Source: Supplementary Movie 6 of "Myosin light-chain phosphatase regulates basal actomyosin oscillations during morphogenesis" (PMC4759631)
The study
The authors image the follicle cells, the epithelium that surrounds the germline in the Drosophila egg chamber, live in cultured ovaries. They study myosin and F-actin at the basal surface of these cells and the role of a myosin phosphatase subunit, Flapwing.

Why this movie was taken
It belongs to a set (Movies 4-6) following myosin and F-actin in the same control egg chamber type, stage 10 (S10), not mutant and not drug-treated. The egg chamber expresses Sqh-mCherry (red, myosin-II regulatory light chain) and Lifeact-GFP (green, F-actin). Focus is on the basal surface. The caption names both channels, but the frames seen show only red, so this file is probably the Sqh-mCherry channel alone; this is unsure. Single panel. Methods: confocal stacks of 11-12 slices, 0.42 µm apart, shown as maximum projections for analysis; one frame every 30 s. The file has 85 frames (about 42 min if that interval applies). No clock or scale bar is visible.

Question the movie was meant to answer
How does the myosin signal at the basal surface of individual follicle cells behave over time, and does it differ between cells?

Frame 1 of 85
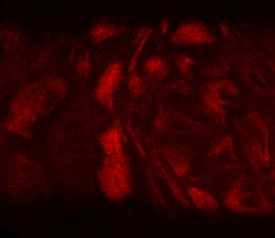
The follicle cells form a single epithelial sheet around the germline, and we are looking at their basal surfaces, which face the basement membrane. There, actin bundles anchored by integrin adhesions carry myosin-II. From other work, these bundles run mostly around the egg chamber's circumference, and at stages 9-10 myosin accumulates and disperses on them in cycles of several minutes, helping restrain the chamber's width as it elongates. Rho kinase promotes phosphorylation of the regulatory light chain Sqh, which activates myosin; the phosphatase containing Flapwing reverses it. This unperturbed chamber should show how that balance plays out cell by cell.

At this moment the cells differ strongly. Some carry dense Sqh-mCherry across much of their basal surface, including what are probably two touching neighbours in the lower centre-left, while cells beside them are nearly empty. Others hold myosin only in narrow strands or frayed, branching arrays, consistent with motors lying along actin bundles, though F-actin is not visible here. The mosaic suggests that neighbours are not all contracting in step. However, one frame cannot separate cells caught at different phases of a cycle from cells with lastingly different myosin levels, and Sqh abundance does not directly report phosphorylation or force. The curved surface leaving focus probably dims cells at the margins.

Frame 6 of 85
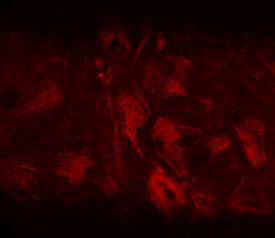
The follicle cells are turning basal myosin over within minutes, each on its own schedule, so much of the opening mosaic reflected phase rather than fixed differences. The two bright lower centre-left neighbours, and the loaded cell above them, lose most of their Sqh-mCherry over the first three or so intervals (about 1.5 min at 30 s per frame), leaving mainly thin strands. Cells just beside them then load: a central cell and its neighbour fill from faint, fibrous signal, while a lower cell thickens around a myosin-poor middle. Another cell on the left dims only late.

Opposite changes in adjacent cells argue against bleaching or a uniform focus shift, though some drift occurs. This is too fast for new synthesis, so existing myosin probably assembles into filaments where Rho kinase activity dominates and disassembles as phosphatase dephosphorylates Sqh. Several narrow strands outlast the broad patches, suggesting a more stable myosin pool. Repeated cycles in one cell are not yet shown.

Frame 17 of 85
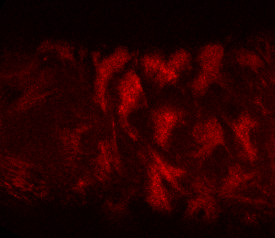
The follicle cells are now completing repeated cycles of basal myosin assembly and loss, which the earlier frames could not establish. The central cell peaks near frames 7-8, is almost emptied of Sqh-mCherry by frame 13, then refills by frames 15-17, about 4.5 min from peak to peak at 30 s per frame. Its upper-left neighbour also empties and refills, and the lower cell with the myosin-poor middle thins to edge strands before reloading. The right-hand neighbour, only weakly loaded before, fills over the same minutes. Other cells are out of phase: a narrow cell beside the long strand peaks near frames 10-11, when several of these are fading.

"Each on its own schedule" was too strong, since the central cell and two neighbours fill nearly together; mechanical coupling or chance could explain this. Return to similar places suggests that some actin-adhesion scaffold is retained while Rho kinase and phosphatase activities alternately dominate, though neither enzyme is imaged. The scaffold is not fixed, however: in the companion Lifeact movie of this chamber, F-actin in the central cell rises and falls with its myosin. Thin strands beside the central cell survive its trough, supporting a slower-exchanging myosin pool.

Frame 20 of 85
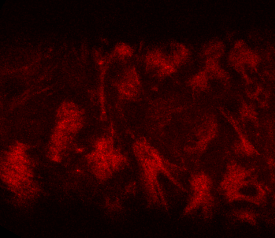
The follicle cells swap roles again: the cluster that had just refilled releases its basal myosin while several cells to its left assemble theirs. The central cell dims first, within one interval, and is nearly empty by frame 20. Its upper-left neighbour stays loaded through frame 18, then shrinks and fades, and the right-hand neighbour declines more gradually. Near-synchronous refilling therefore does not bring synchronous release, suggesting that any mechanical coupling is loose and disassembly is set largely within each cell.

Meanwhile three cells on the left go from sparse, fibrous Sqh-mCherry to dense patches, mostly by frame 19, and two lower-right cells also fill, one around a myosin-poor gap. Such fast filling probably draws on existing myosin. It is not simply myosin loading onto unchanged bundles, because in the companion Lifeact movie of this chamber F-actin rises strongly with myosin in one of these cells. An elongated upper cell loses its broad band but keeps a narrow strand, adding support for a slower-exchanging pool. The forked lower cell loses about half its signal but never empties: its lower limb thins, then its upper end fills, so regulation can also differ within one basal surface.

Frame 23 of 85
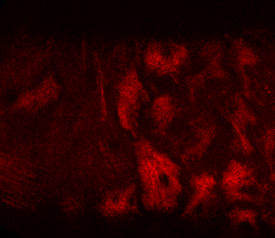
The three left-hand follicle cells release their basal myosin almost together, so my earlier conclusion that disassembly is set largely within each cell was too strong. Dense since about frame 19, their patches fade sharply over frames 20-22, then become diffuse haze, probably as filaments come apart and Sqh spreads into the cytoplasm. The far-left cell keeps fine parallel strands. The chamber jumps or shifts focus briefly at frame 22, but it is back in place at frame 23 with these cells still nearly empty, so the release is real. An upper-left cell meanwhile broadens its thin strands into a band. Shared tension or coincident phases could explain the joint release.

The central cell refills by frame 23, about 3-4 min after its last loaded state, adding another cycle. Its upper-left neighbour loads progressively, extending as an arc along one edge before filling inward. The forked cell fills between its limbs, leaving a small myosin-poor hole, so its redistribution became whole-surface assembly. The right-hand neighbour stays weak, so this cluster no longer refills as a unit.

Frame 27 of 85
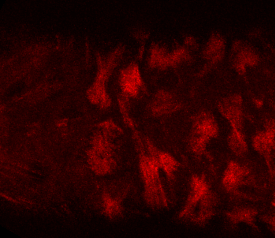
The right-hand neighbour did refill, only later than the central cell, so this cluster is phase-shifted rather than uncoupled. It gathers Sqh-mCherry from frame 24 and is a compact patch by frame 26, just as the central cell, fullest around frames 24-25, fades to wisps by frame 27. That gives the central cell another release, with similarly short cycles.

Loading speed varies. A left-hand cell, probably one of those that emptied together, goes from a few strands to a dense patch almost entirely in the last interval. The cell with the long strand instead fills over about 1.5 min, its upper end first and then its lower end, so long-lived strands may mark bundles onto which more myosin assembles.

Loss is also local. The upper-left neighbour keeps a bright patch at one end while its lower arm thins to a strand, and the forked cell's hole opens into a cleft. Local dephosphorylation or contraction pulling the network together could each explain this; without F-actin, they cannot be separated.

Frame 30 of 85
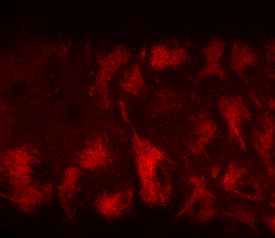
Several lower-left follicle cells now reload basal myosin close together, while the central cell stays almost empty and its upper-left and right-hand neighbours release theirs. The far-left cell holds only fine strands through frame 28, gains Sqh-mCherry at frame 29 and is dense by frame 30, around a myosin-poor pocket. A narrow cell beside it fills over the same minute, and the next cell along the lower edge broadens its patch. This clustered loading again hints at shared tension or signalling, though chance overlap remains possible.

The large left-hand cell instead spreads myosin across its basal surface by frame 28, then condenses it into a smaller patch by frame 30. Contraction could gather the network, or filaments could disassemble at one side first. The elongated upper-left cell, the one with the long strand, loses its lower patch as its upper end fills, another sign of subcellular regulation.

Broad signal goes before strands again: the elongated cell's lower patch thins to a short bright strand at frame 29, and the upper-left neighbour loses the haze along its lower arm but keeps the strand there, supporting a slower-exchanging pool.

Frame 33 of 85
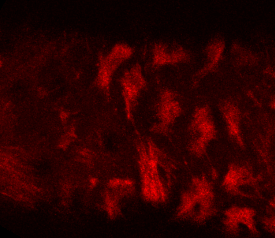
The lower-left group of follicle cells that loaded together now releases basal myosin together, while the central cluster reassembles its own. The large left-hand cell's patch shrinks steadily to faint wisps, and the narrow cell breaks into two patches and then a small remnant. The far-left cell loses density mainly by frame 33, exposing fine parallel strands, as expected if filaments dissociate from bundles that remain. Shared tension or signalling is plausible, but cells elsewhere are filling.

The central cell refills over frames 32-33, about 4 min after its last peak. Its right-hand neighbour starts first and is dense by frame 32, reversing their earlier order; "phase-shifted" therefore did not mean a fixed lag, and their cycle lengths probably differ. The upper-left neighbour weakens at frame 31, then rebuilds myosin down to the strand at its lower end, suggesting a retained bundle is reused. The forked lower cell, now the large, most heavily loaded one, stays dense but resolves into parallel strands at its upper end. In its earlier cycles its signal fell by half or more between pulses, but between frames 24 and 28 it fell only about a fifth, so a cell can go on pulsing without coming close to emptying.

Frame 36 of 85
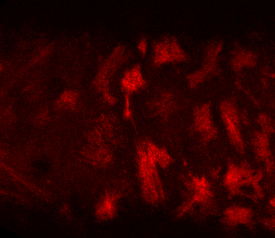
The central follicle cell releases basal myosin again: its patch shrinks through frame 35 and is haze by frame 36, while its right-hand neighbour falls more slowly, losing its lower end. The upper-left neighbour instead concentrates Sqh-mCherry in a compact upper patch, joined by a thin strand to a bright lower tip. The tip may be where the bundle anchors, though adhesions are not imaged.

The large left-hand cell, emptied by frame 33, assembles a broad, speckled mesh almost entirely in the last interval. This looks like many small myosin assemblies forming across an existing network, rather than spreading from one edge. Farther left, another cell fills by frame 34, compacts by 35 and is fading by 36, so some pulses last only about a minute.

The large loaded cell, the forked one of earlier frames, gains a dense side limb as its lower end thins, so its persistent loading conceals internal redistribution. A star-shaped cell beyond it narrows to a bright core with radiating strands, which local contraction or peripheral disassembly could explain.

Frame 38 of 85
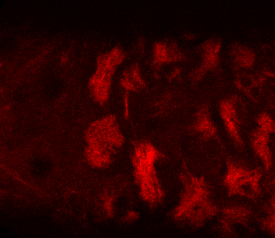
The speckled-mesh follicle cell completes its myosin assembly over about a minute, peaking about 4.5 min after its last peak: Sqh-mCherry rises across nearly the whole mesh at once, making an even, sharp-edged patch by frame 38. Its footprint hardly shrinks, so recruitment at many sites explains this better than contraction concentrating existing assemblies. The elongated cell above it fills into a broad band at frame 37, then becomes brighter and narrower by 38, perhaps recruitment followed by contraction. Between these loading cells and the nearly empty central cell, the upper-left neighbour releases its patch and bright lower tip but keeps the joining strand, again consistent with a slower-exchanging pool.

The star-shaped cell's narrowing was not the start of a full release: myosin fills back between its strands, leaving a small hole. The large loaded cell also reverses its redistribution, losing most of the side limb as its lower end refills. Both therefore shift myosin between basal regions without emptying, suggesting local control of assembly within a cell. Two lower-edge cells are meanwhile fading.

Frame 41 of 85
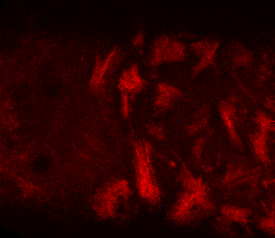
The speckled-mesh follicle cell disassembles its myosin as fast as it built it. Sqh-mCherry thins across nearly the whole patch by frame 39, is haze by 40 and is essentially gone by 41. The patch breaks up in place without first shrinking inward, so filaments probably come apart at many sites, as expected if phosphatase activity overtakes Rho kinase across the surface.

The elongated cell above takes another route: its flanks fade while a few strands brighten, then weaken. Preferential loss around more stable bundles may therefore explain much of the narrowing I tentatively linked to contraction.

The upper-left neighbour rebuilds its patch and thickens the surviving strand, again reusing a retained site. The central cell starts to refill at frame 40 from its upper end, about 3 min after its last peak, with a small separate patch below by 41, while its right-hand neighbour empties. A lower-left cell reloads around a myosin-poor gap. The large loaded cell keeps its parallel strands but loses its side limb, except for a bright spot near where the limb's tip had been.

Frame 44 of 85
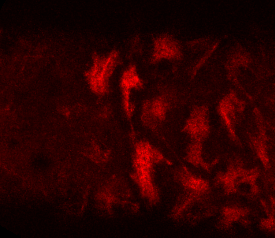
The large loaded follicle cell rebuilds the side limb it had just lost, and to the same endpoint. Myosin bridges back to the small Sqh-mCherry spot at the old limb tip at frame 42 and fills the limb by 43-44, while the cell's parallel strands merge into a denser patch. The spot may mark a surviving actin attachment that guides reassembly, though neither actin nor adhesions are imaged here.

The elongated upper-left cell likewise reloads around its surviving strands, mostly by frame 43. A triangular upper-right cell does the reverse, shedding its fan to leave one oblique strand. Both support a stable bundle with more exchangeable myosin around it.

The central cell's two patches join at frame 42 and broaden at 43, but its lower part is already fading by 44, while its right-hand neighbour becomes dense. The lower-left cell condenses to a bright core at frame 43, then nearly empties; contraction before release or edge-first disassembly could explain this.

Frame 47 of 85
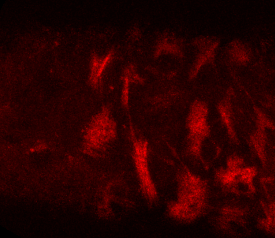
The speckled-mesh follicle cell begins another full cycle, its Sqh-mCherry peaking by frames 46-47, about 4.5 min after its last peak and matching the central cell's latest period. This time myosin builds at the lower end first and fills upward over about a minute, so whole-surface recruitment is not a fixed rule, even in one cell. Fine parallel striations at its lower edge suggest assembly along existing bundles.

The large loaded cell loses its side limb within one interval, this time keeping no bright tip spot, which weakens my idea that a spot guides each reassembly. Its body narrows to a longitudinal band. The upper-left neighbour and the elongated cell above also shed their broad patches while keeping strands, and the triangular cell reloads around its surviving strand, all fitting a stable bundle with exchangeable myosin around it.

The central cell empties to wisps, while its right-hand neighbour stays dense and the star-shaped cell fills between its limbs.

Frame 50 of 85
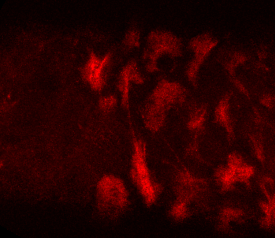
The central follicle cell refills with basal myosin in the same spatial order as its previous cycle. Sqh-mCherry gathers at the upper end by frame 49, with a faint separate patch below, and the two join by frame 50, about 3-4 min after the last peak. This repeat suggests a preferred initiation site, perhaps set by retained actin or by local Rho kinase activity. Its right-hand neighbour again does the opposite, losing its lower end first and keeping a small oblique patch.

The speckled-mesh cell empties mostly by frame 49, but this time it leaves an upper remnant, so its release pattern varies as its loading did. The star-shaped cell likewise shrinks to a bright lower patch.

The lower-left cell fills over about a minute, largely closing its myosin-poor gap. The elongated upper-left cell broadens around its surviving strands. The large loaded cell gains lower flanks and about 40% more signal above background from frame 47 to 50, so it is pulsing on a raised baseline rather than holding steady. The tip spot returns at frames 48-49 but no limb forms, weakening further the idea that it guides reassembly.

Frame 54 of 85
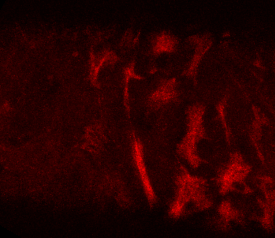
The large loaded follicle cell releases more of its basal myosin than in its recent cycles, from the edges inward. Its flanks go first, and by frame 54 a narrow longitudinal band remains. The band does not brighten as it narrows, so loss around a more stable bundle fits better than contraction gathering the same myosin.

The central cell repeats its release order as well as its loading order: it is full at frames 51-52, and loses its lower end by 53. The upper patch brightens at frame 53 while the cell's total signal falls by about a third, then fades, so local contraction or continued recruitment there accompanies the loss below. Its initiation site therefore also keeps myosin longest, perhaps through locally higher Rho kinase activity or denser actin. The right-hand neighbour again opposes it, thinning to an oblique strand, then loading from its lower end at frames 51-52 into a continuous band by 54.

The lower-left cell empties within about 1.5 min as the star-shaped cell refills beyond its bright remnant. The speckled-mesh cell loses its remnant, and faint striations by frame 54 may begin another cycle.

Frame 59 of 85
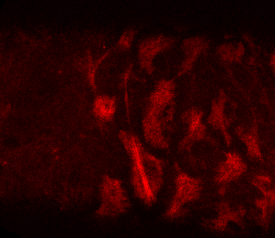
The large loaded follicle cell never emptied: its narrow longitudinal band persists through frame 56, then Sqh-mCherry returns on both flanks from frame 57, enclosing a myosin-poor pocket by 59. So its "release" was shedding from a lasting core, again fitting a stable bundle with exchangeable myosin around it. The elongated upper-left cell shows the same within one cycle, filling at frames 55-56, then emptying back to a similar forked pair of strands by 58-59.

The speckled-mesh cell loads almost evenly by frames 55-56, then its patch shrinks toward the upper end and brightens by 59. Its area more than halves and its peak rises by nearly half above background, but its total signal falls by about 40%. Unlike its earlier break-up in place, this combines loss below with either contraction or continued recruitment above; contraction of a fixed amount of myosin would not lower the total.

The central cell fades by frame 56 and refills by 59, about 4 min after its last peak, but as one continuous arc rather than two joining patches, so its loading order is only a tendency. Its right-hand neighbour again declines in opposition, while the lower-left cell reloads.

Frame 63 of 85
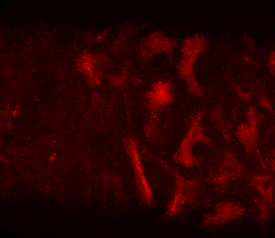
The follicle cells keep a few myosin-bearing strands while rapidly exchanging the broad Sqh-mCherry around them. The large loaded cell loses most of its flank and closes off its pocket signal by frame 60, so that pulse lasted only about 1.5-2 min, while its band persists to frame 63. The elongated upper-left cell refills by frames 61-62, about 3 min after its last peak, then shrinks back toward its strands. The upper-left neighbour builds a cap at the top of its strand at frames 60-62, then loses it, while the strand survives faintly.

The central cell again loses its lower end first, but its upper patch becomes compact and brighter. Local contraction or continued recruitment there could explain this; simple disassembly cannot. Its right-hand neighbour opposes it, assembling downward around a myosin-poor hole into a continuous band.

The speckled-mesh cell's compaction ends in fading within about 1-1.5 min, and the lower-left cell empties to haze by frame 62, so a dense patch is short-lived in both.

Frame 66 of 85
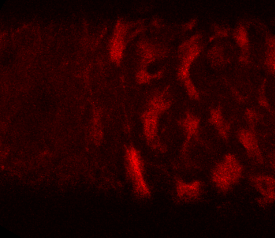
The central follicle cell reloads its lower basal surface from the patch it had kept, so the compaction at frame 63 was not the start of full release. Sqh-mCherry spreads downward from frame 64 and forms an arc by 66, while the upper patch loses its peak brightness. Its right-hand neighbour again opposes it, losing its lower end by frame 65 and keeping an upper patch with a thin strand.

A cell near the lower right assembles a sparse mesh into a dense patch over about 1.5 min. The large loaded cell's lasting band regains flanks, whereas the elongated upper-left cell drops to thin strands within one interval. A cell above the central one shifts its myosin from an upper cap to a curve around a myosin-poor pocket, another redistribution without emptying.

At frame 66 the chamber probably rolled or shifted focus, so the sudden loss of a lower-edge patch and of the star-shaped cell's tail may not be disassembly; the star-shaped cell had already been filling between its limbs at frame 65.

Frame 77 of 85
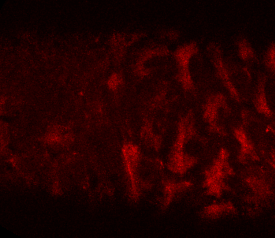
The follicle cells divide into two loosely opposed groups. At frame 73 the central cell, the cell with the myosin-poor pocket and an upper-left cell are loaded, while the right-hand neighbour is down to a strand and the dense lower-right cell is nearly empty. By frame 77 the lower pair has refilled and the upper three have faded, which argues against bleaching or defocus. Tension shifting between neighbours could explain this, as could coincident phases.

The central cell completes another cycle of about 3.5 min, again loading from its upper end. Three left-hand cells load and fade in sequence over frames 67-73, too few to call a wave.

The large loaded cell thins to a fibre by frames 71-73, widens again at 74-76, then narrows around the same fibre. The triangular cell now holds a dense curved band throughout, while the cell to its right broadens a thin strand into a narrow band by frame 77. Both fit stable bundles that outlast the exchangeable myosin. The star-shaped cell's tail is back by frame 68, so its loss at frame 66 was probably focus or rolling.

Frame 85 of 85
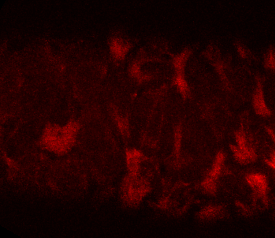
The follicle cells are still cycling basal myosin at the end, about 42 min in, but less strongly in places. The central cell refills from its upper end, peaks around frame 80 (about 3.5 min after its last peak) and falls to fine strands by 84; its last two peaks rise about a third less above the troughs than its earlier ones. The brightest left-hand patches are also dimmer over the last 7 min, whereas right-hand cells change little. Bleaching should dim all cells alike, so drift, curvature or a real decline is more likely. The pocketed cell above the central one loads with it and fades by 82.

The right-hand neighbour stays dense through that pulse, then sheds its flanks to a thin strand by 84. Both cells are thus loaded together, then emptied together, so their opposition was at most a drifting phase difference, and my two opposed groups at frame 77 overstated it.

The large loaded cell's long-lived fibre thins to faint strands by frames 81-83, so even this core is not permanent, and Sqh-mCherry rebuilds around it by 84-85. A left-hand cell goes from empty to dense between 82 and 84. Overall, neighbours differ mainly in phase, pulse regularity and retained strands, probably reflecting locally regulated Rho kinase and phosphatase activity, which are not imaged.

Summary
Follicle cells carry myosin-II on actin bundles at their basal surface. From other work, Rho kinase promotes assembly and contraction there, Flapwing-containing phosphatase opposes them, and the resulting tension restrains egg-chamber width. Here, assuming 30 s per frame, Sqh-mCherry gathered and dispersed repeatedly in individual cells for about 42 min. The central cell peaked at about 3, 7.5, 12, 16.5, 21, 25.5 and 29.5 min, a steady 4-4.5 min rhythm, then at about 36 and 39.5 min after a more complicated compaction and reloading at 31-33 min. The speckled-mesh cell kept a similar 4-5 min rhythm about 2 min behind it until 27.5 min. Many cells filled or emptied within 0.5-2 min, probably by recruiting and releasing existing myosin. The large loaded cell, forked in early frames, pulsed every 3-4.5 min too, but for much of the movie on a raised baseline, shedding its flanks to a narrow band by 26.5 min and to faint strands by 40-41 min. Late pulses were weaker in the central and left-hand cells. In the companion Lifeact movie of the same chamber, F-actin rises and falls with myosin in these cells, so the actin network cycles too. Sqh level is not a direct readout of phosphorylation or force, and the enzymes were not seen.

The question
Basal myosin pulses repeatedly in individual cells, and it does differ between cells. The central cell shows the cycling best (peaks near frames 7, 16, 25, 34, 43, 52, 60, 73 and 80; low near 13, 21, 30, 39, 47, 56 and 84). Opposite changes in neighbours (frames 17-20 and 73-77) argue against bleaching or uniform defocus. About half of the most variable regions have a clear period, typically 4.5 min. Cells differ in phase, in regularity (the right-hand neighbour's peaks are 3-8 min apart), and in whether they empty or keep a strand (the large loaded cell, frames 41-59). Cells clearly pulse without field-wide synchrony. Whether mean levels differ lastingly is only partly answered: drift and curvature affect marginal cells, and brief focus jumps occur at frames 22 and 66.

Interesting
Narrow strands outlast broad patches, and myosin reassembles around them (frames 41-44, 54-59, 80-85). The companion Lifeact movie shows F-actin in these strands, so they may be stable bundles with slowly exchanging myosin, though the large cell's core had thinned by frame 83. I am confident of the persistence, less so of the mechanism. FRAP of strands versus patches, with an integrin marker, would test it.

The central cell often loads from its upper end and loses its lower end first (frames 40-44, 49-54, 63), and its upper patch can brighten while the whole cell loses myosin (frames 51-53). A local Rho kinase or actin bias could cause this; confidence is moderate, from one cell. In other work Rho kinase peaks about 1 min before basal myosin and Flapwing about 1 min after it [PMC5865161], so imaging both across many cells would test it.

Groups of neighbours sometimes load or release together (lower-left cells, frames 28-33), then drift apart, and across the field correlation is nearly gone beyond about one cell width. Elsewhere the oscillator is reported to be biochemical and not controlled by cortical tension [PMC5865161], so chance overlap of cells with similar periods is a sufficient explanation; confidence in coupling is low. Laser-cutting one cell's bundles or activating Rho in it optogenetically would test it.

